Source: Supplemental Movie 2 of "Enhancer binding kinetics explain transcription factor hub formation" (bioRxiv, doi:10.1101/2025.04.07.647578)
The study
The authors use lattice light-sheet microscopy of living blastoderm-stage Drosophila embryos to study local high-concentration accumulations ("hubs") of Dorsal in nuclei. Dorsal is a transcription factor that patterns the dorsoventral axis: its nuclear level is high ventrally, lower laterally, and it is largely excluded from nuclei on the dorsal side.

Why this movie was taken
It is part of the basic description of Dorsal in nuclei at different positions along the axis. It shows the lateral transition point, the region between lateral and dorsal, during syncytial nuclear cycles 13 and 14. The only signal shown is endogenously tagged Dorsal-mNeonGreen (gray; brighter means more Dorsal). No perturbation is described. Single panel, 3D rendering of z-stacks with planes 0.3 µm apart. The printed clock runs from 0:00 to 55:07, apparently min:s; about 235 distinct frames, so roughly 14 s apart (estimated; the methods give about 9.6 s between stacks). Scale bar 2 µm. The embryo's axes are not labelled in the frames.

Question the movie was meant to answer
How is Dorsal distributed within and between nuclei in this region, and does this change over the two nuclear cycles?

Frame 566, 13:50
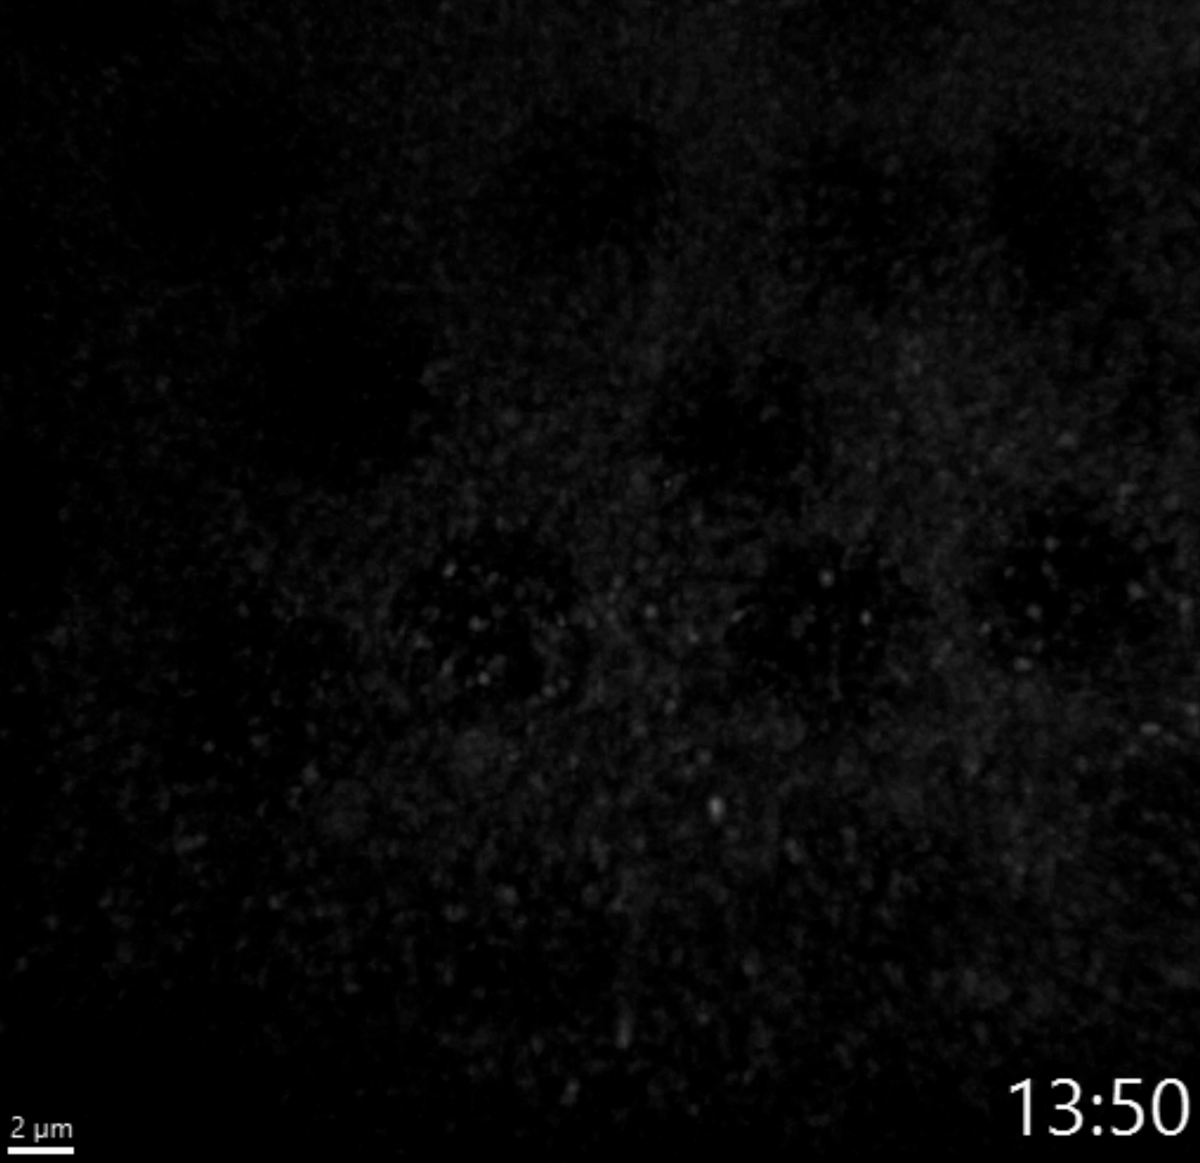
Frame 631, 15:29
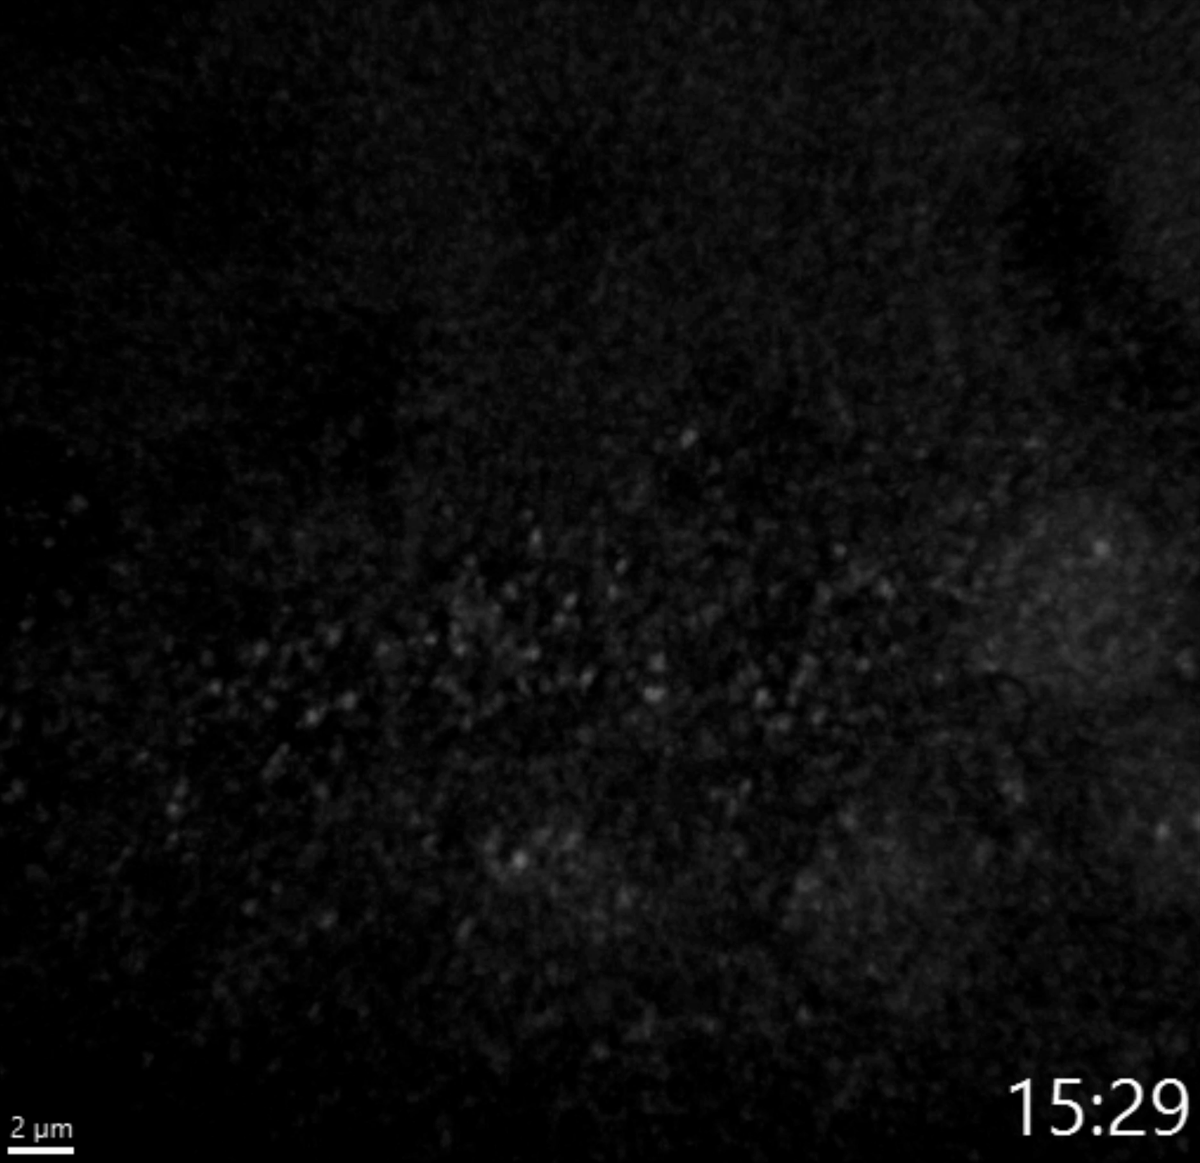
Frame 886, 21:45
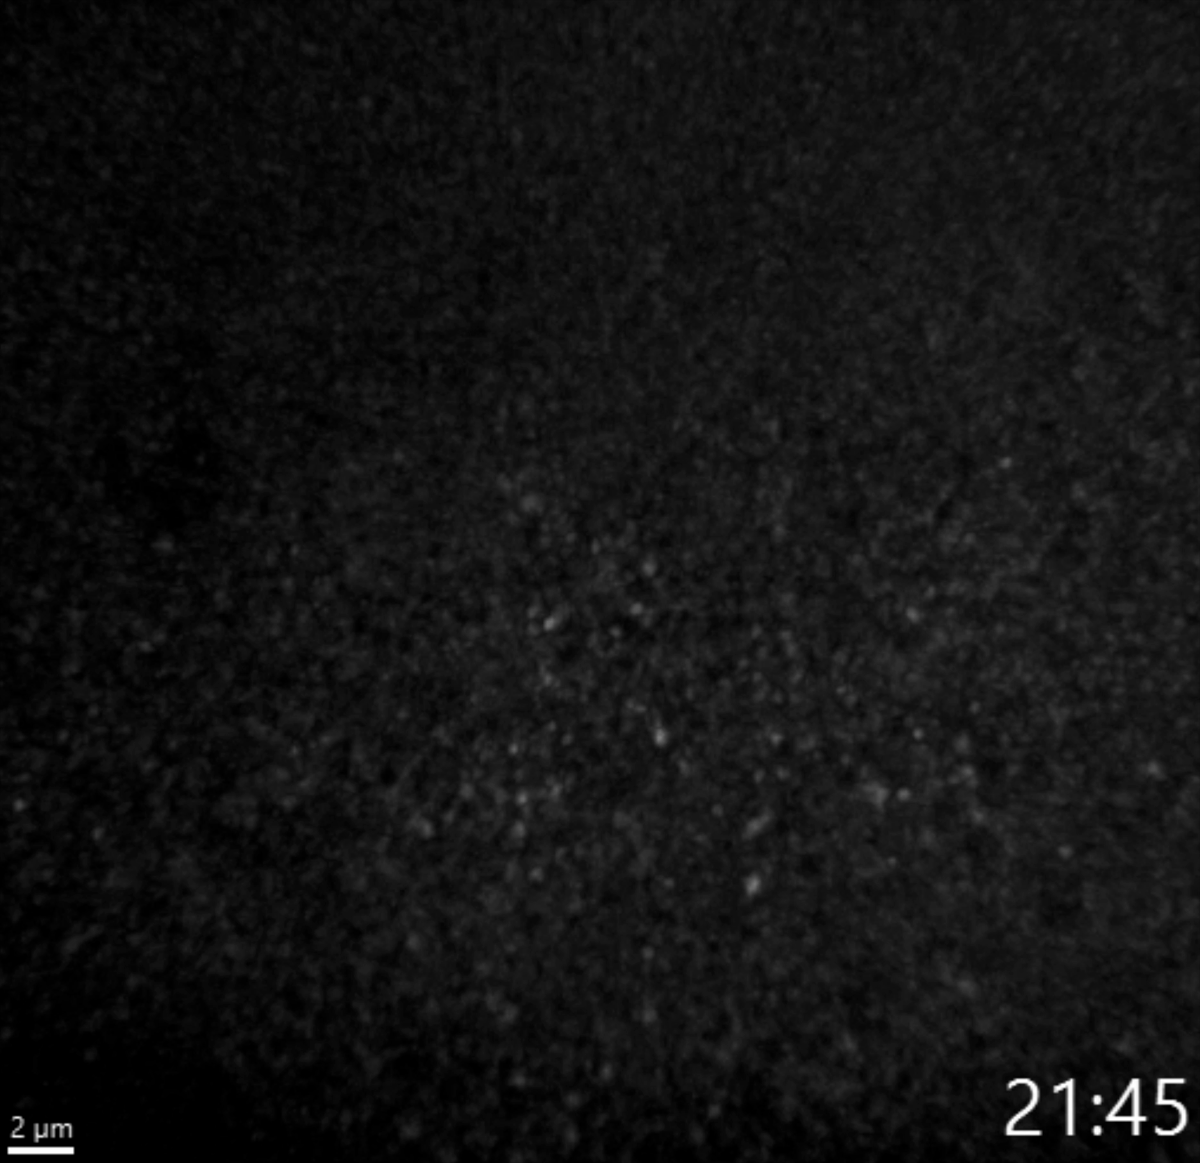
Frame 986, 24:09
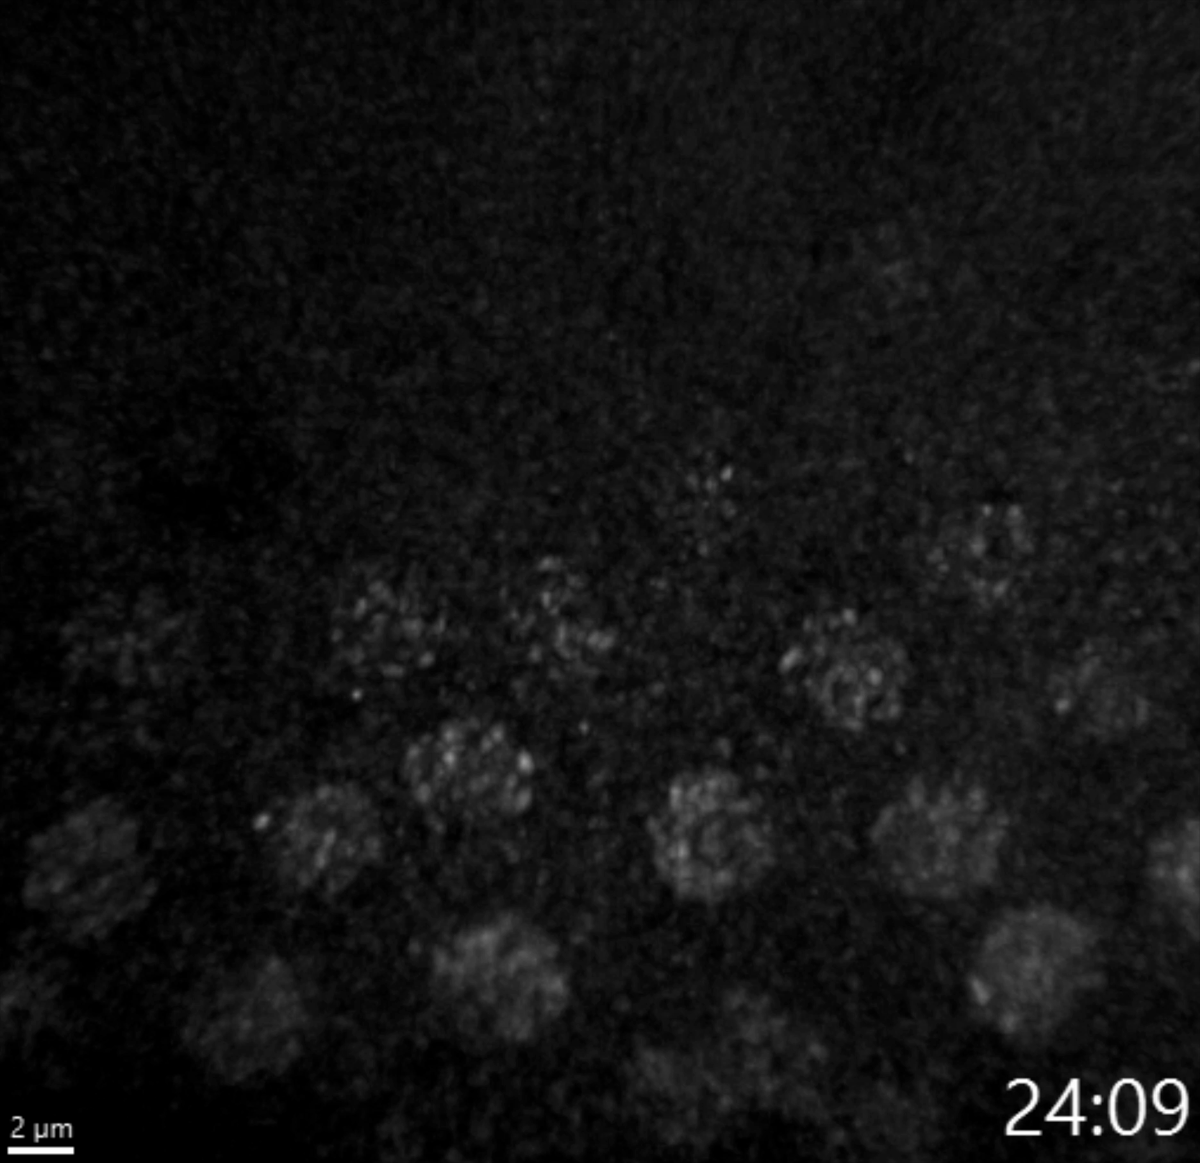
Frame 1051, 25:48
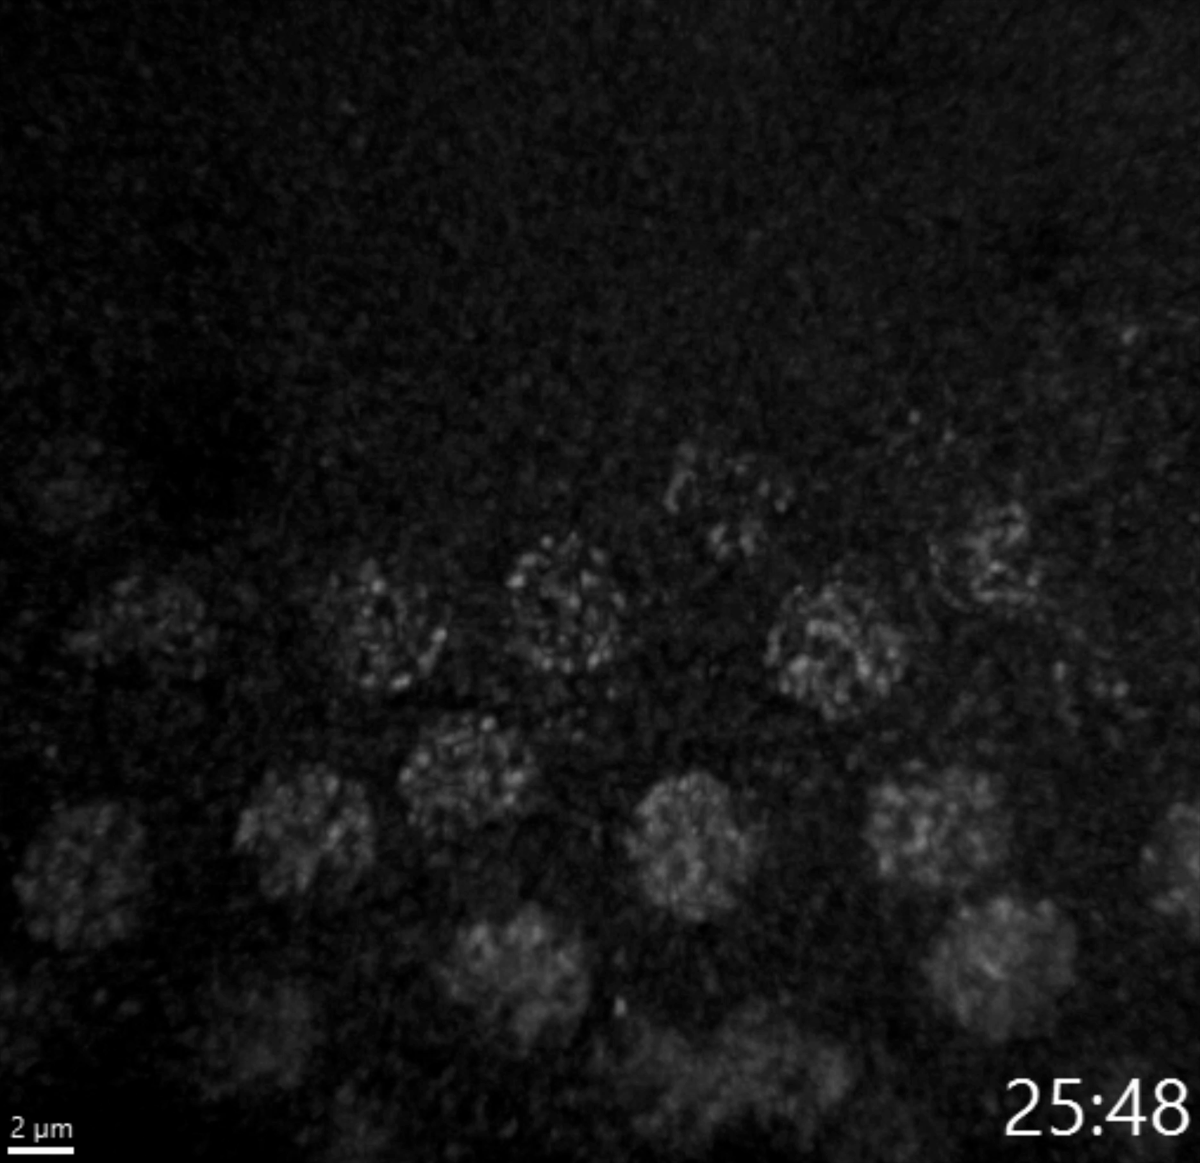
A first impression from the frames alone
Nuclei switch from excluding Dorsal in cycle 13 to holding it in cycle 14. Seen: mid-field cycle 13 nuclei settle at about a third of the cytoplasmic level. After one mitosis, nuclei over the same ground are brighter than their surroundings within about 2-4 min. The mitotic areas linking the cycles move less than about 1 µm, so sideways drift is a poor explanation. Known: the Dorsal gradient grows in amplitude from cycle to cycle. A change of sign in the nuclear-to-cytoplasmic contrast near the dorsal limit is more than simple growth. Inference: the balance of import, export and Cactus retention crosses one here, perhaps because cycle 14 begins with more Toll-derived free Dorsal or less Cactus, or because smaller nuclei import faster. A change in imaged depth or a roll of the embryo about its long axis remains possible.

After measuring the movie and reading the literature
Nuclei that shut Dorsal out refill next cycle
In one fly embryo, nuclei in a patch of the flank lost the protein Dorsal during one cell cycle, were flooded with it as they entered division, and after division the nuclei seen over the lower part of the same ground held more Dorsal than their surroundings.

What is missing comes first. Linking daughters to mothers is the test the claim most needs; it was tried and was no better than chance (p=0.18). A second transition-zone embryo, a histone or envelope marker, Cactus and raw stacks are not available. Everything below concerns one embryo.

The pixels bear out the first reader's description. Late in cycle 13, 14 of 14 segmented nuclei are darker than their surroundings; 9 of them lie in the lower field (y>450), some only weakly dark. Early in cycle 14, 16 of 16 detected nuclei in that lower field are brighter than their surroundings, having risen from about 1. Above that line nuclei do not become bright in early cycle 14 (0 of 1, then 0 of 3 detected). Clipping exaggerates the ratios, not the sign.

One thing was missed. The first switch happens at entry to mitosis. In place, 9 of 9 tracked nuclei go from dark to bright, eight of them by 15.8 min, and 14 of 14 exceed their surroundings at about 16.5 min. Local cytoplasm falls in 7 of 9. Contrast then decays to one by 20-22 min. Loss of the nuclear barrier is the natural reading, without an envelope marker; the excess over one is unexplained and its size is inflated by clipping. Only later do new nuclei accumulate Dorsal.

Several measurements weaken the comparison. Part of it is phase: in early cycle 13 the lower field has few detections (1, 2 and 3 nuclei, all dark), and fixed circles there read near one, the lowest above one. One object was automatically called bright late in cycle 13, and the detector misses a visible dark area later. In-plane drift is about 1 µm, but correlation is weak at 20-21.5 min and the lower edge brightened.

In Movie S1 the lateral embryo has 8 of 8 and 21 of 21 detected nuclei above cytoplasm in early cycles 13 and 14, its bright edge hardly moves, and no flip is seen.

The source says the gradient flattens at mitosis and re-forms, and plots lateral nuclei brighter in cycle 14 (Fig 1D); Fig S1 has no cycle comparison. The nearest paper opened, PMC4400154, describes dorsal nuclear Dorsal falling in interphase and resetting at division; amplitude growth over cycles is also known. A growing gradient must cross one near its edge, so 'more than simple growth' is not established, and Cactus, Toll or size causes are untested. Primary live-gradient papers were unavailable.

Verdict: a clear example, in one embryo, of largely known gradient dynamics.

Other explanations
- Roll or tissue replacement, about 15%. Against: measured drift about 1 µm, whereas about 15 µm separates the lowest dark nc13 nucleus (y 966) from the uppermost clearly bright nc14 one (y 491). For: weak correlation at 20-21.5 min and failed mother-daughter pairing.
- Depth change, about 10%. For: bottom strip brightened. It could hide dark nuclei and alter ratios, but should not make a depleted nucleus brighter than its surroundings (inference; rendering mode unknown).
- Phase mismatch (late nc13 against early nc14), about 8%. The few early-nc13 detections at y>450 (1, 2 and 3 nuclei) are dark, and late nc14 stays bright where late nc13 was dark; but fixed circles read near or above 1 in early nc13, so part of the contrast is phase.
- Display clipping, about 2% as cause of the sign: it exaggerates 'a third' but cannot reverse contrast.
- Toll, Cactus or nuclear-size cause: untested, single channel.
- Overshoot at mitotic entry: organelle exclusion, binding or release from Cactus; not distinguished, size inflated by clipping.

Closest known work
Nearest opened: PMC4400154 (O'Connell and Reeves 2015; passages). Same: Dorsal saw-tooth, dorsal nuclear level falling through interphase and recovering at the next start, modelled as mixing with cytoplasm at mitosis. Left as new: per-nucleus crossing from below to above cytoplasm near the edge in one embryo, and an overshoot rather than equality at mitotic entry.
- PMC8189453 (opened, passages): summarises amplitude growth from cycle 10 to 14 and oscillating basal levels; no per-nucleus N/C at the edge.
- PMC7162545 (opened, passages): live amplitude nc12-14; not N/C sign.
- PMC11330768, PMC11993255, PMC8722393 (opened, passages): no such report in the passages read.
- PMC3469262, PMC2799810, PMC3365200: not available, so primary live-gradient papers are unchecked and may contain this.
- PMC11222656 (not opened; abstract): tubulin concentrates in the nuclear volume at envelope breakdown in worm oocytes, a possible parallel.

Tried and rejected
- Mother-daughter pairing by midpoints: no better than random rotations (p=0.18); no lineage claim. First attempt failed on an import.
- Fixed nuclear circles after about frame 1300: unreliable as nuclei move; several then read below 1 (0.58-0.98), whereas re-segmentation reads bright.
- Movie S1 ventral segmentation failed and bands badly on repeat; not used.
- One automatic 'bright' object at y>450 in late nc13: rejected by eye only.
- Exact N/C values: not quantitative because of clipping (7-52% zero binned pixels in tracked nc13 nuclei).
- A clean right-to-left wave of filling: not claimed, since the last nucleus to fill (x 1072, y 268) is also at the right.
- The dark area near x 730, y 840 at about 32-40 min in nc14 was noticed, not pursued.

